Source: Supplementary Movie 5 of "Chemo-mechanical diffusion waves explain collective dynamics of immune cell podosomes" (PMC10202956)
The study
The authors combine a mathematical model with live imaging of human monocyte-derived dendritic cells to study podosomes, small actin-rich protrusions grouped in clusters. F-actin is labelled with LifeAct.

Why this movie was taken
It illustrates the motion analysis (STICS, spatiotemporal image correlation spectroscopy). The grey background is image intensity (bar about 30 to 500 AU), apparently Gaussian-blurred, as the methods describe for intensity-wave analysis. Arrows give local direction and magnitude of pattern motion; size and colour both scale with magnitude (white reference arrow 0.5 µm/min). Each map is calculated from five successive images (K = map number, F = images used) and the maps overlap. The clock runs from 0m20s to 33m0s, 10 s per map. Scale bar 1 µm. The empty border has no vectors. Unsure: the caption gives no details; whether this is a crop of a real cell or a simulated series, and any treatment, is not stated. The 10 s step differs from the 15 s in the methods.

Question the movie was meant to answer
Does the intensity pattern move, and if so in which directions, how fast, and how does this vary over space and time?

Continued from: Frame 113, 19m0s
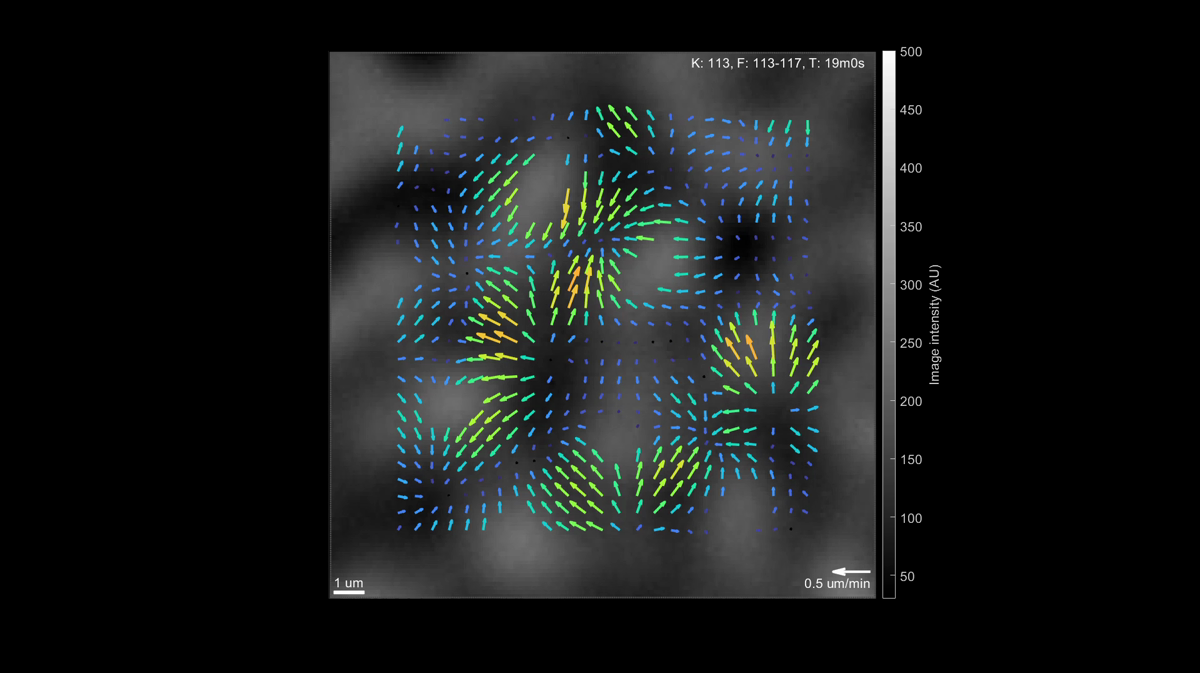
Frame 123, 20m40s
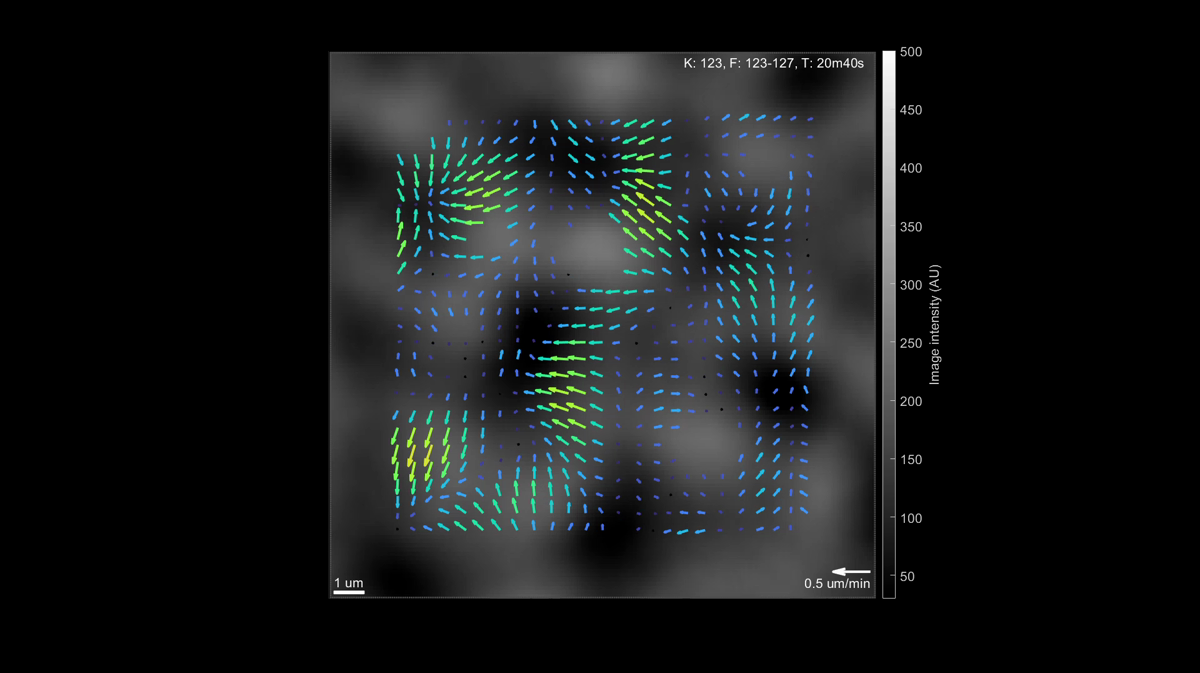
The modelled cluster passes another contrast peak at about 20m20s: gains are complete at several sites, deep low zones lie beside them, and motion has slackened over most of the field before starting to pick up. The upper-centre gap closed as predicted: its two opposed streams collapse by 20m10s and a bright patch fills their meeting place, while holes deepen behind both. The lower hole formed where the upward and leftward streams had parted. A new leftward stream now enters it from the opposite side, rising from almost nothing to about 0.3 µm/min. The upper hole is likewise approached from its right. Loss followed by motion inward from another flank suits coupled neighbours rising in turn better than sustained one-way flow.

At bottom centre, the parting arrows weaken as a hole opens. On the right, the upward stream halves after 19m30s, leaving the hole ahead only partly filled and a deeper one behind; since the rest of the field slows too, this is probably the lull rather than a failed advance. At upper left, arrows now converge on the dark band from three sides, so gain is likely there.

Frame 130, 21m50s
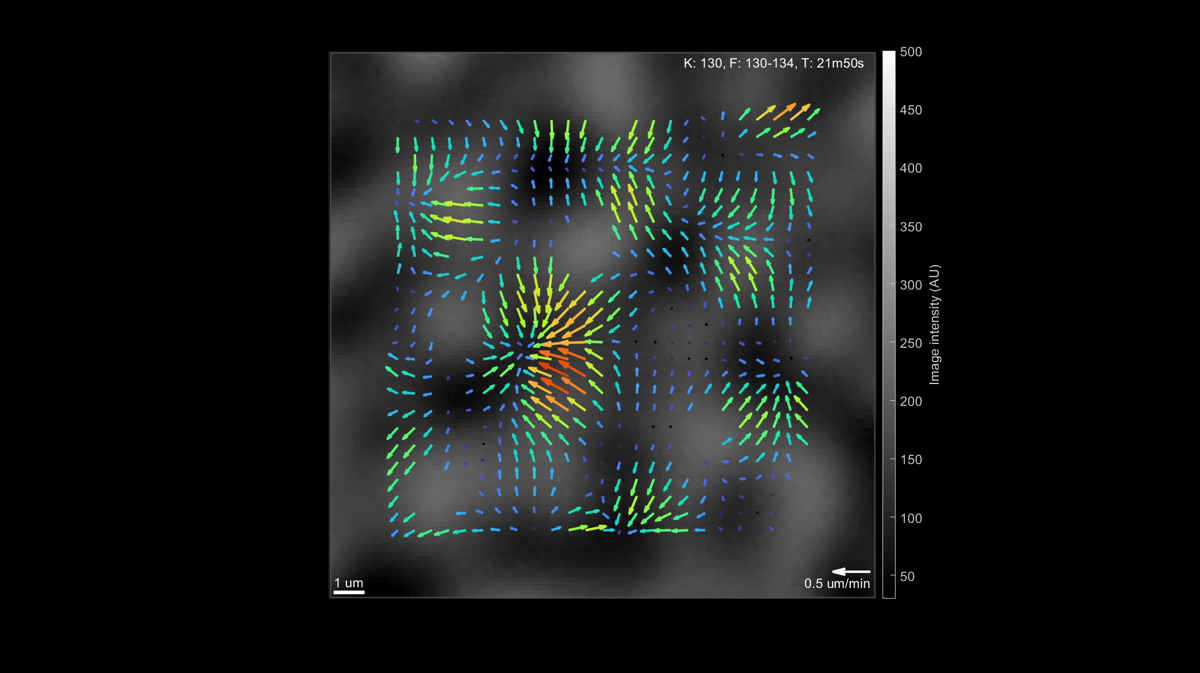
The modelled cluster is refilling its low zones together as its fast phase returns, and the hole left of centre gains from every side. By 21m20s arrows enter it from above, below, left and right, and its right-hand stream climbs from about 0.3 to between 0.4 and 0.5 µm/min, the fastest so far. The hole lightens while the upper-centre patch above it dims, and a new low zone appears to its lower left, where arrows part. Such inward closure with loss around it fits neighbouring sites exchanging phase, as coupled oscillators do, better than one wavefront sweeping across.

On the right, the upward advance strengthens again after the lull, meets a new downward stream, and the hole ahead partly fills. The deeper hole behind shrinks as arrows enter from below. The upper hole is still dark, but opposed arrows now point into it, and others converge at bottom centre, so gain is likely at both. Average speed is about half as high again as at 20m20s while contrast falls, the same pairing as in earlier bursts.

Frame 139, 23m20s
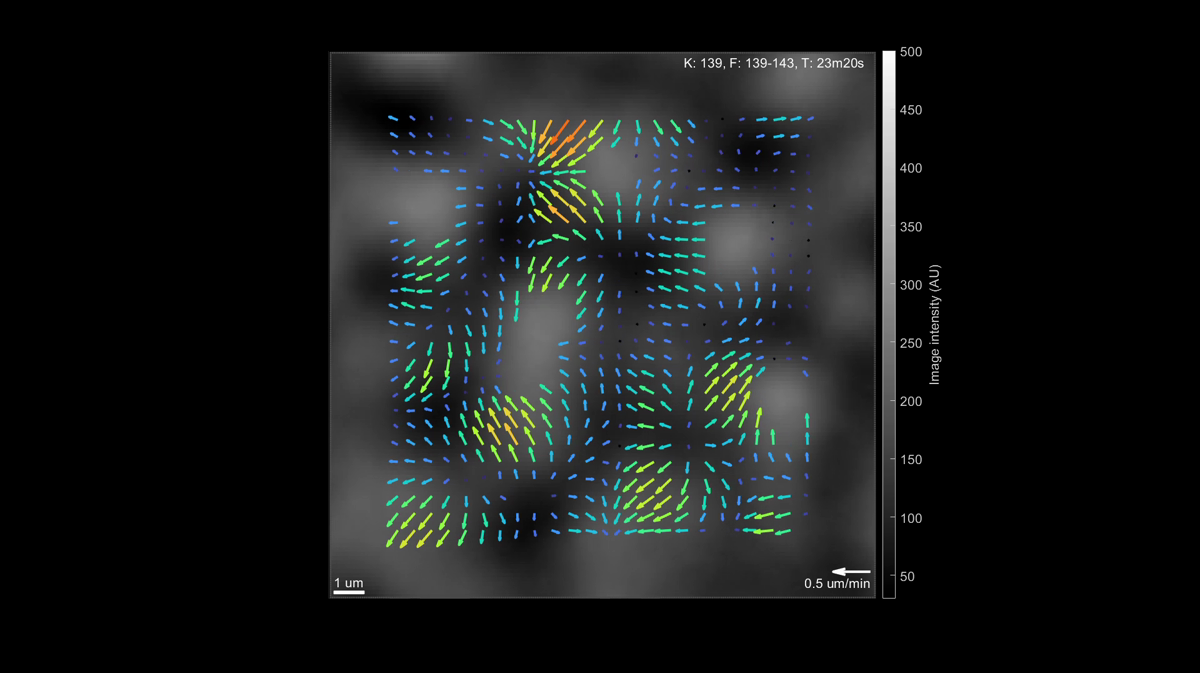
Gain has followed convergence again in the modelled cluster: the hole left of centre that arrows entered from every side is now an elongated bright patch. The fastest inward motion, near 0.5 µm/min, switches from its lower-right flank to its upper flank by 22m20s, as the former upper-centre patch darkens. It then fades from 22m50s as the site nears its peak and the field-wide burst, centred on about 22m30s, passes. That staggered contribution fits neighbours falling in turn better than one front, though a short-range wave could carry each step.

On the right, opposed streams are replaced by a bright patch, and weaker leftward motion now leaves its flank. Below it, the upward stream peaks near 0.4 µm/min around 22m40s before a second patch forms, but the gap between them stays fairly dim. At upper right, motion fades once a hole has opened.

The upper hole is only partly refilled: brightness builds on its right while its darkest part shifts down and left. Streams approaching the low zone at lower left suggest it may refill next.

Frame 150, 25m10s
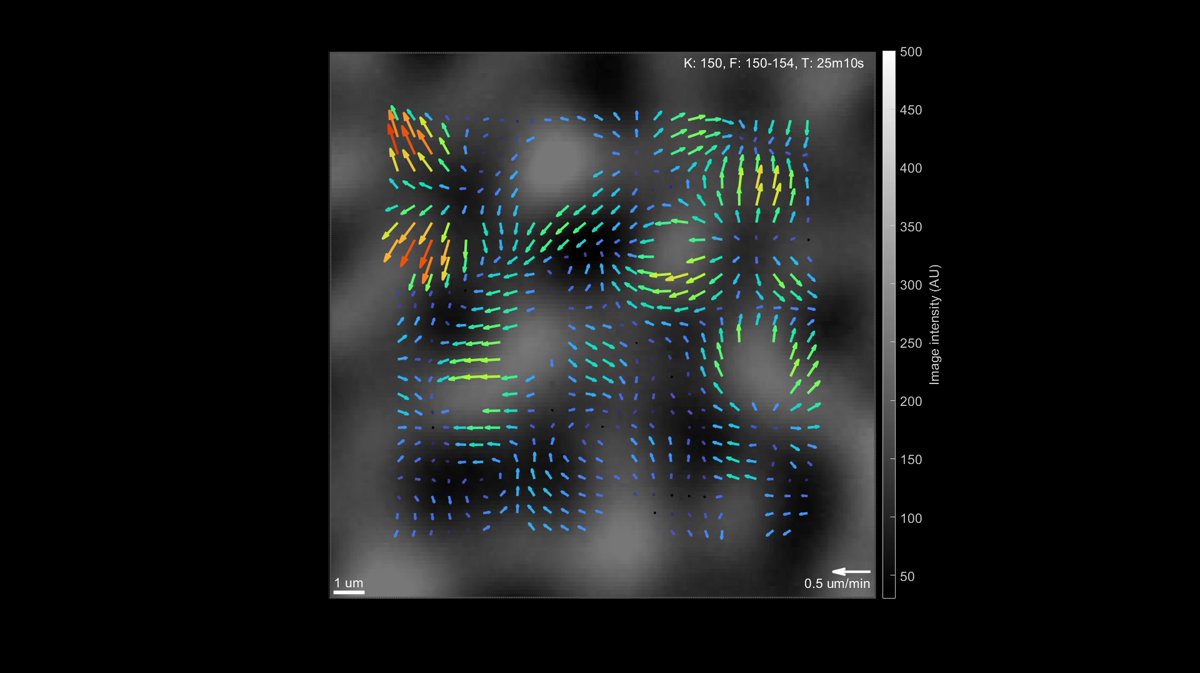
The modelled cluster passes a contrast peak and lull at about 24m20s to 24m40s, and loss then begins at several neighbouring sites, most sharply at upper left. There a bright patch fades as motion parts above and below it, climbing from at most 0.3 to nearly 0.5 µm/min by 24m50s while most of the field is slow. By 25m10s its site is dim and the formerly dark areas on both sides have brightened. Two opposite exits from one patch fit a site falling while neighbours on both sides rise, better than one passing front.

Convergence again precedes gain: bright patches now occupy the upper hole and the bottom-centre meeting place, where arrows have weakened. The low zone at lower left refills as predicted, while the elongated patch beside it fades and leftward motion grows to about 0.3 µm/min. That steadier handover could be a short-range wave.

On the right, the hole at the top fills as an upward stream builds to nearly 0.4 µm/min, with loss behind it. The bright patch to its lower left moves leftward toward a deepening hole, a probable next site of gain.

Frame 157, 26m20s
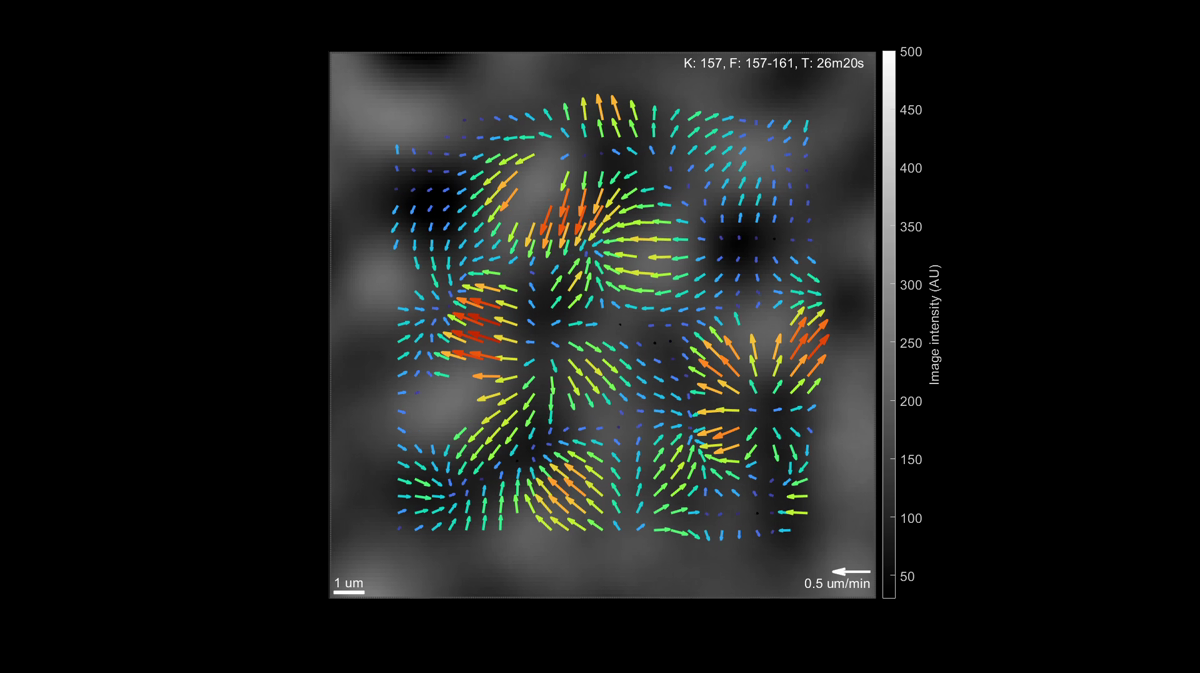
The modelled cluster enters its most vigorous fast phase so far, with several sites losing and gaining signal together. Left of centre, leftward motion climbs from about 0.3 to nearly 0.5 µm/min as a dim zone replaces much of the elongated patch. Motion also builds down and to the right from this zone, so the site is falling while neighbours rise around it, rather than sending out a single wave as I suggested at 25m10s.

The deep hole in the upper centre fills as predicted, fed from above, below and the right, while the bright patch above it dims and shifts toward it. On the right, a bright patch gives way to a hole with arrows fanning outward at up to about 0.45 µm/min, and brightness moves upward. At upper left, motion collapses once the patch is lost, as expected near the bottom of its cycle.

Average speed has nearly doubled since 24m40s as contrast falls. The burst falls about four minutes after the last, so the simultaneous acceleration is the shared rhythm, not a new signal; directions still differ, arguing against bulk flow.

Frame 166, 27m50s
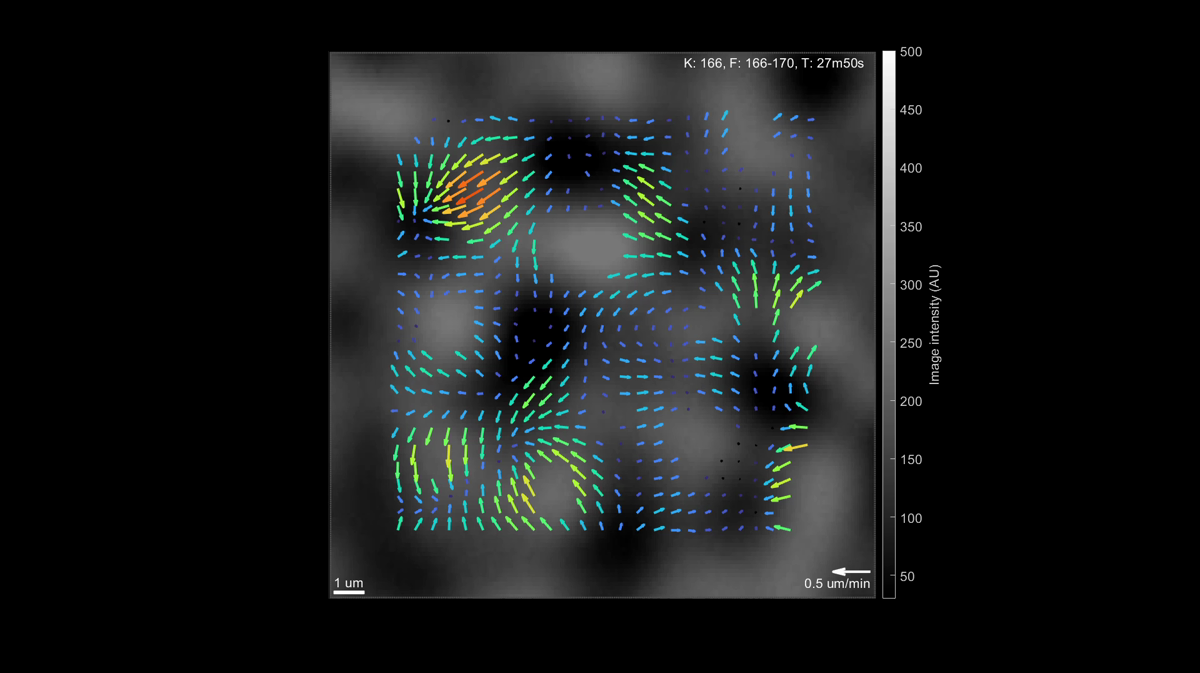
The fast phase subsides across the modelled cluster: average speed drops by about a third from 26m30s as contrast rises to a new peak, the lull expected as most sites near their extremes. Left of centre, leftward motion falls from nearly 0.5 to about 0.2 µm/min as a bright patch forms where opposed arrows met, leaving a deep low zone behind. The upper-centre meeting place also becomes bright, and a hole replaces its donor patch above.

Timing still differs locally by a minute or so. The donor patch is lost in two directions: the downward stream dies by 27m20s once its target has filled, while the one toward the upper-left hole stays near 0.4 µm/min as that hole shrinks. Sites there are still rising, so this branch could be a short-range wave.

At bottom centre, motion peaks around 26m50s, before a bright patch appears. On the right, the outward fan weakens beside a deepened hole, while the hole above partly refills. At lower left, a new downward stream leaves a fading patch.

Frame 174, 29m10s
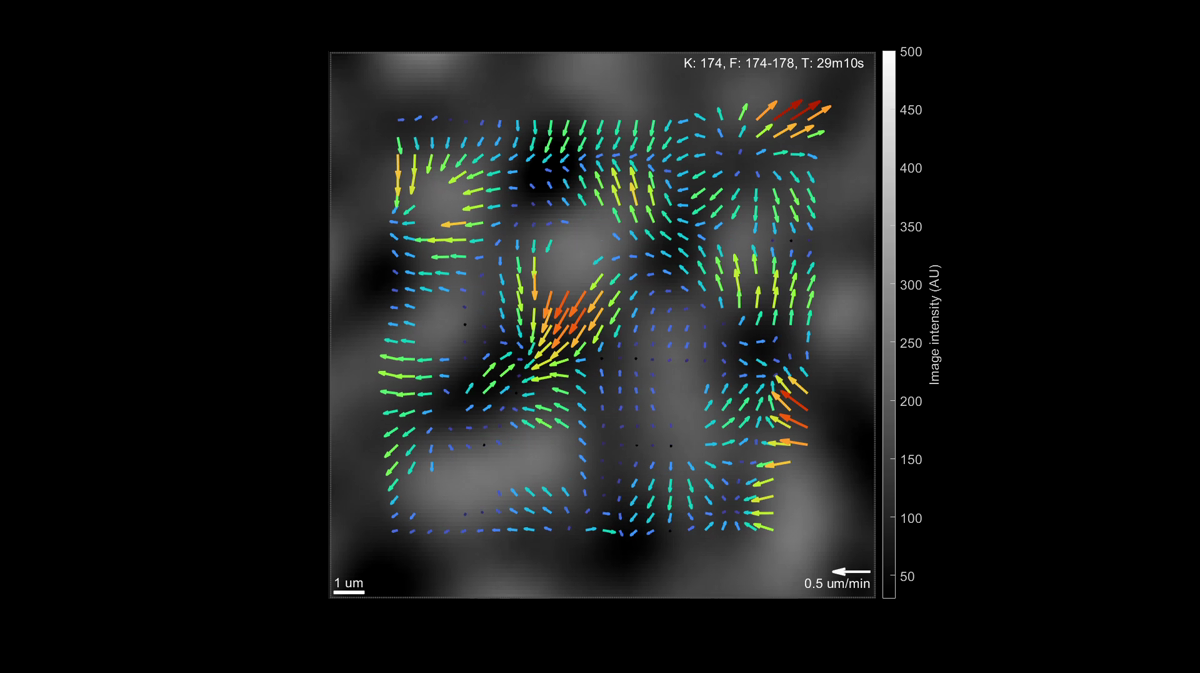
The modelled cluster speeds up again after the lull near 28m10s, field-wide on average but with some sites ahead of others. At upper left, motion into the hole from above and the right peaks near 0.5 µm/min around 28m30s, then drops as a bright patch forms, completing the gain expected there. The upper-centre patch now loses signal on its lower flank. Its down-left stream climbs from about 0.2 to nearly 0.5 µm/min while the deep zone left of centre narrows, with weaker arrows entering from below. The sites there are rising as the patch's own fall, which could be a short-range wave.

At lower left, two patches become one elongated bright area where streams had met, and motion nearly stops. At upper right, a bright region dims as arrows part, reaching about 0.5 µm/min outward; the inward branch meets the upward stream, and a patch brightens there. The right-hand hole shrinks as leftward motion strengthens. The mosaic is once more nearly the negative of the one 3m40s before, so these staggered peaks are phase differences within one common rhythm.

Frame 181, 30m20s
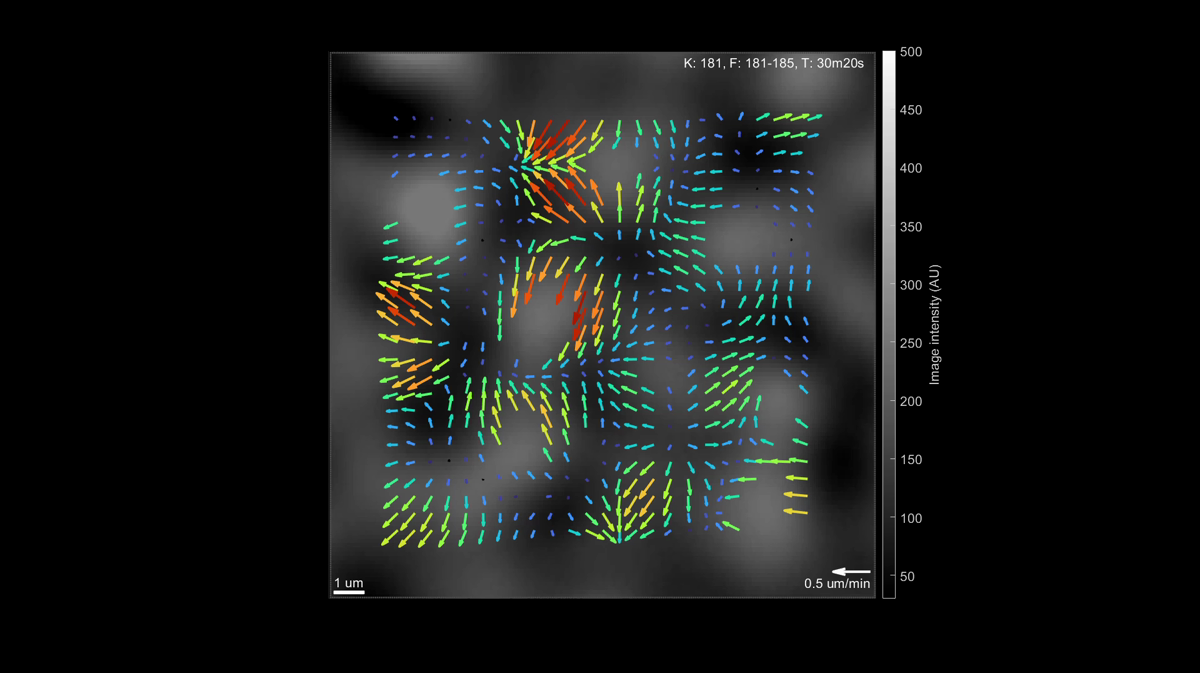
The modelled cluster completes the upper-centre handover in another fast phase, peaking at about 30m00s, and new losses begin around it. The bright patch shifts progressively about 2.5 µm down and left in little more than a minute, and by 30m20s it fills much of the deep zone, leaving dimness where it began. Its arrows remain mostly near 0.5 µm/min, several times too slow for that shift. No podosome can drift in this simulated field, so the shift is sites peaking in sequence along a path: the phase travels, as in a short-range wave, and the arrows underestimate it.

Above, two streams join and enter the upper hole, rising from about 0.25 to above 0.5 µm/min by 30m10s as it lightens. At upper left, motion fades around the brightening patch, as expected near its peak, while the patch below dims and its leftward motion reaches about 0.5.

The elongated lower-left patch shrinks as arrows part upward and down-left. On the right, outward motion weakens beside an opened hole, and two bright patches form where streams had met.

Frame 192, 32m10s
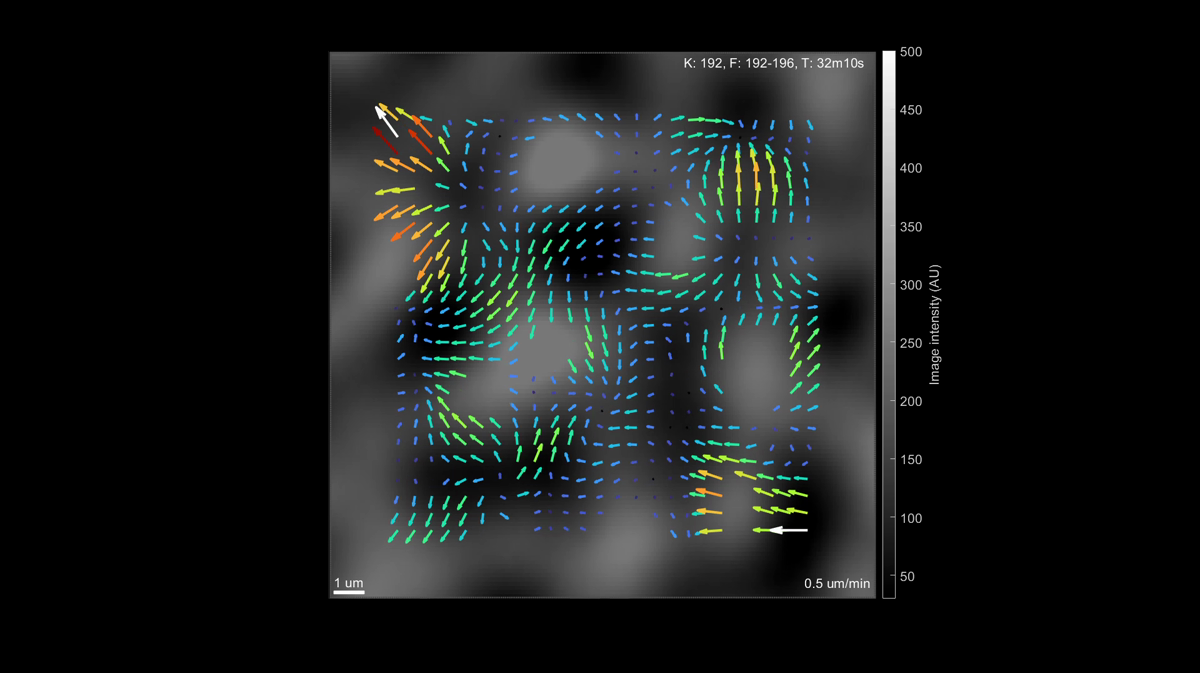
The modelled cluster reaches its strongest contrast yet as gain completes at its upper and central sites, motion lulls around 31m30s, and the sharpest loss moves to upper left. The upper hole becomes a bright patch by 31m30s, as its converging arrows predicted, and motion there falls from above 0.5 to below 0.2 µm/min. The central patch keeps growing from below: an upward stream peaks near 0.45 around 31m00s to 31m20s while the lower-left donor patch becomes a dim band. Gain from above then below suits neighbours contributing in turn, and weakens a single short-range wave as the whole story here.

The upper-left patch, near its peak at 30m20s, fades within two minutes. Arrows part up and down its flanks, strengthening from almost nothing to about 0.5, as it falls and adjacent sites rise. At upper right, another patch dims as motion leaves it upward and downward, while brightness appears to its left. Bottom centre brightens after its stream fades. Leftward arrows now enter the hole beside the central patch, a likely next gain. One cycle earlier, at 24m50s, the mosaic was much the same (correlation 0.92).

